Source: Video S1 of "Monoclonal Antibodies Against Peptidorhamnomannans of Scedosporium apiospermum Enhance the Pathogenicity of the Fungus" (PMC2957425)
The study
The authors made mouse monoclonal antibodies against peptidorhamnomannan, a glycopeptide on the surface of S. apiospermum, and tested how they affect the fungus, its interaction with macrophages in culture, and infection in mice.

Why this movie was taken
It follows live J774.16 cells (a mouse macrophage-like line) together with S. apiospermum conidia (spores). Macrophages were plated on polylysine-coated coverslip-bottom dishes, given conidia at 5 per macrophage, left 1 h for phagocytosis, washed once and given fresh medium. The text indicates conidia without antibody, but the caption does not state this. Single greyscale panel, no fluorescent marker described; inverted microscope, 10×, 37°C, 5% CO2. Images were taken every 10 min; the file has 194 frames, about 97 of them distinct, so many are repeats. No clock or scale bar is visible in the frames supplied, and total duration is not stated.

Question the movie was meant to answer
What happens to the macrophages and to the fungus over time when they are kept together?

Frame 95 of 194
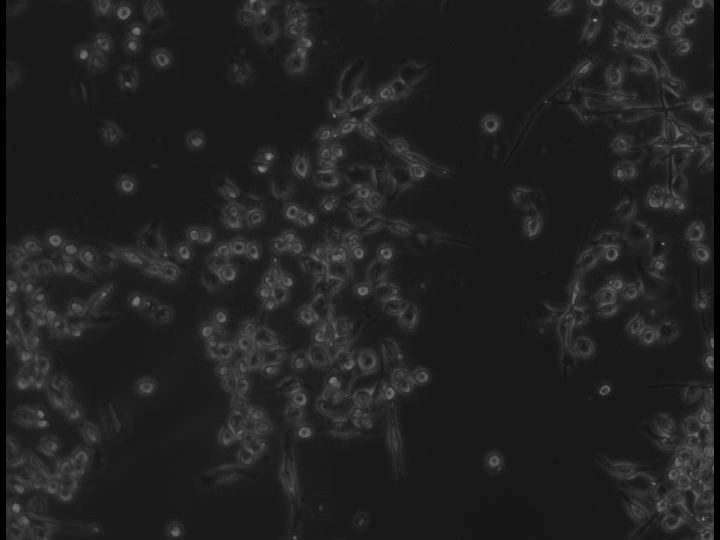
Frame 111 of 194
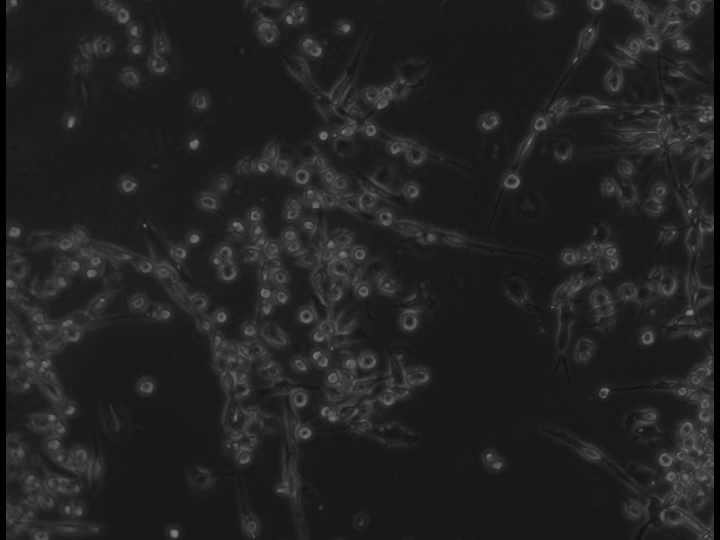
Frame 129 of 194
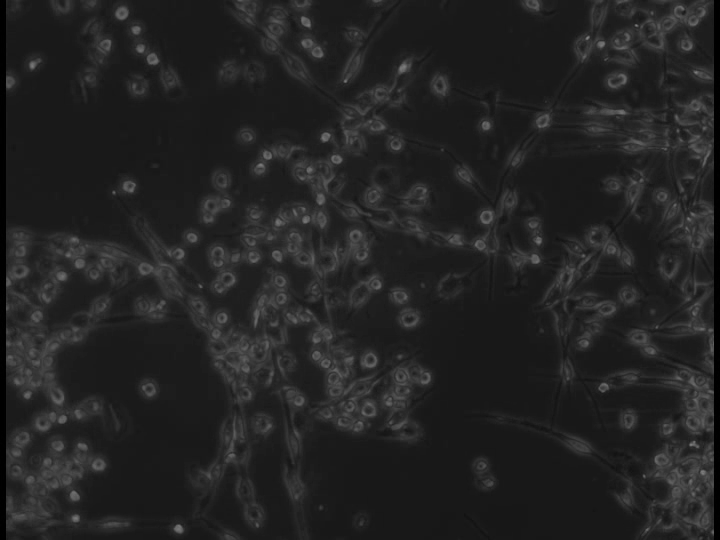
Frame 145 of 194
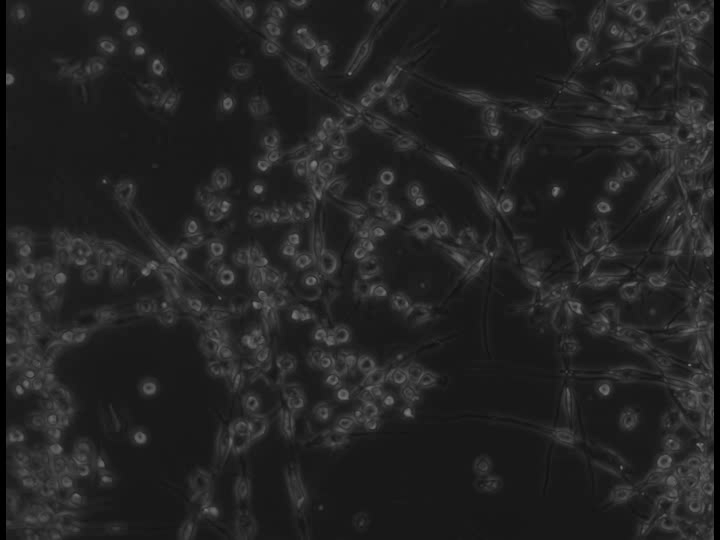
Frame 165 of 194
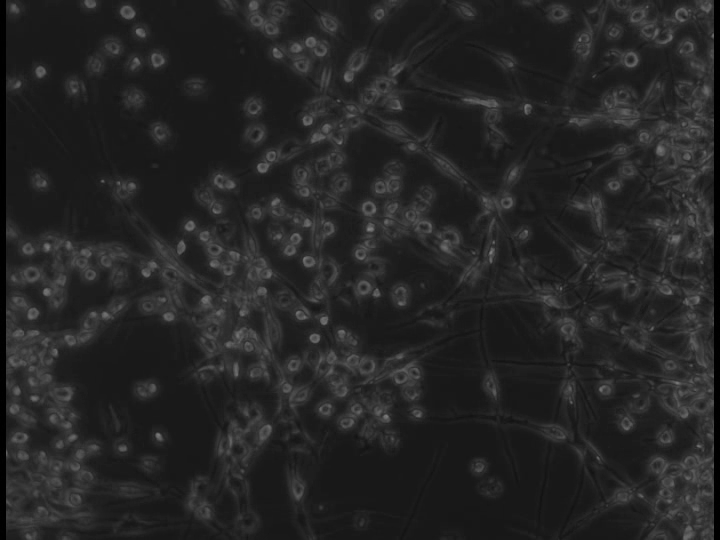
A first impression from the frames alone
Macrophages follow hyphae but leave the growing tips bare, although they can move fast enough to catch them. Frames: files of macrophages line up on hyphae, yet thin dark filament repeatedly sticks out bare ahead of the leading cell. Tips advance about three macrophage widths per hour, while one macrophage in the same field crosses open ground at more than ten per hour. Speed alone therefore does not explain why leaders stay behind. Inference: gripping the hypha may slow the cell, or the newly made wall at the apex may offer less adhesive ligand than the older wall. That would be relevant to a study of a surface glycopeptide. A secreted repellent at the tip is a more remote option.

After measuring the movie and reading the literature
Growing fungal tips outrun the macrophages riding them
In one movie, mould filaments poke out bare ahead of the macrophages strung along them, and in two of six tip-to-cell meetings a macrophage did cover the tip and was then outgrown, so tips are not always avoided, but why followers lag behind them was not tested.

What could not be tested comes first: why followers stay behind the tip. There is one unlabelled movie, two measurable leader-tip pairs and no image of wall ligands.

When Scedosporium hyphae leave the macrophage clusters, macrophages string out along them and bare dark filament often projects ahead of the first cell. This is real: the field is stable and the tips persist through distinct images. Four traced tips grow at 37-51 px/h, about two cell widths per hour. In both leader-tip pairs measured, the follower's body stays behind. On A the gap is nearly steady for about 90 min; on C it widens roughly seven-fold. There is no single regulated distance.

Tips are nevertheless not always left bare. I examined six meetings between a tip and a cell ahead of it. In two, B and E, the cell covers the tip and bare filament later extends beyond it. In one, the tip touches a round, possibly dead cell and grows past. In one, A, the tip passes beside a cell that then lies off the filament, which speaks against my reading. Two are unclear. No follower's body was clearly seen catching a growing tip from behind. On C a thin front probably rides at the apex through about frame 119, judged from wider, brighter edges and a knob later left behind; one bright value on bare hypha D shows that this measure is not decisive.

Bound cells are not simply slow. A cell on H made 10-min steps equivalent to 108-204 px/h and followers on B 92-149 px/h, although H's dash coincides with its tip meeting another hypha and tension may contribute. Other cells held nearly still. The first reader's fast free cell was neither reproduced nor excluded.

The best account, at about 60%, is bursts and pauses of adherent cells combined with steady apical growth. Gripping is inferred, and matches one of the first reader's options. A less adhesive apex remains possible at about 17%; two covered tips show only that an apex can be held. One antibody to the glycopeptide labels the germ-tube apex in Fig 1, but mature tips are not shown. A repellent has little support.

The passages read and figures opened in the source paper do not report this. J774 cells taking Candida hyphae apex-on and failing on long ones is the nearest known result, with stable partial engulfment also known. What is left is a small, unreplicated description in another mould: low interest.

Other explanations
1. Apical wall holds macrophages less well: about 17%. For: both follower bodies lag (2 of 2), A's near contact without capture. Against: covered tips B and E; probable thin cover on C. A graded difference is not excluded; ligands not imaged.
2. Cover missed, thin macrophage edges over many 'bare' tips unresolved at 10x: about 12%. For: C, A's faint flanks. Against: narrow weak edges at most B and D tips.
3. Secreted repellent: about 2%. For: A's neighbour leaves. Against: B's cell moves onto the tip; E's does not retreat.
4. Every bound cell is slower than tips: about 2%. Against: H and B followers.
5. Other, including follower crowding or pulling on hyphae: about 7%; H's dash coincides with its tip meeting hypha B, so tension could contribute.
Artefact: drift, repeated frames and compression blocks checked; they do not create the bare tips.

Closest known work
Nearest: PMC3305454 (opened in passages): J774.1 macrophages engulf Candida hyphae in any orientation including apex end-on; uptake impaired above 20 um. Same: apex can be taken, long hyphae defeat the cell. Left as new: only the description of leader-tip gaps and tip meetings on long Scedosporium hyphae, 2 pairs and 6 encounters.
PMC5897098 (opened in passages): partial engulfment of Candida hyphae with a CR3/actin cuff stable at least 90 min. Same: cell holds part, rest exposed. Differs: no moving tip gap; no cuff visible here.
PMC8053999 (opened in passages): macrophages fold hyphae and slow growth; resembles the displaced end on B.
PMC5261818 (opened in passages): neutrophils engage A. fumigatus tips, induce branching, at least one hypha almost always escapes; macrophages interact less.
PMC10863406 (abstract only): macrophages inhibit extracellular A. fumigatus hyphal growth.
PMC6174640 (abstract only): S. apiospermum conidia with RAW 264.7 cells by electron microscopy.

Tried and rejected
Free-running brightest-spot tracking jumped to neighbours for the H, F and A leaders and is unreliable late on E; replaced by path-restricted tracking. B's tip detector beyond 109 hit its limit; F's tip detector saturated, so no F tip rate. A first segmentation run printed nothing. D's trace follows one branch with jumps, so its rate is approximate. The earlier draft counted only favourable tip meetings; a check added the unfavourable and unclear ones and the probability was lowered. A full tip census was viewed but not scored, as crowded tips cannot be assigned. No micrometre values: no scale bar.

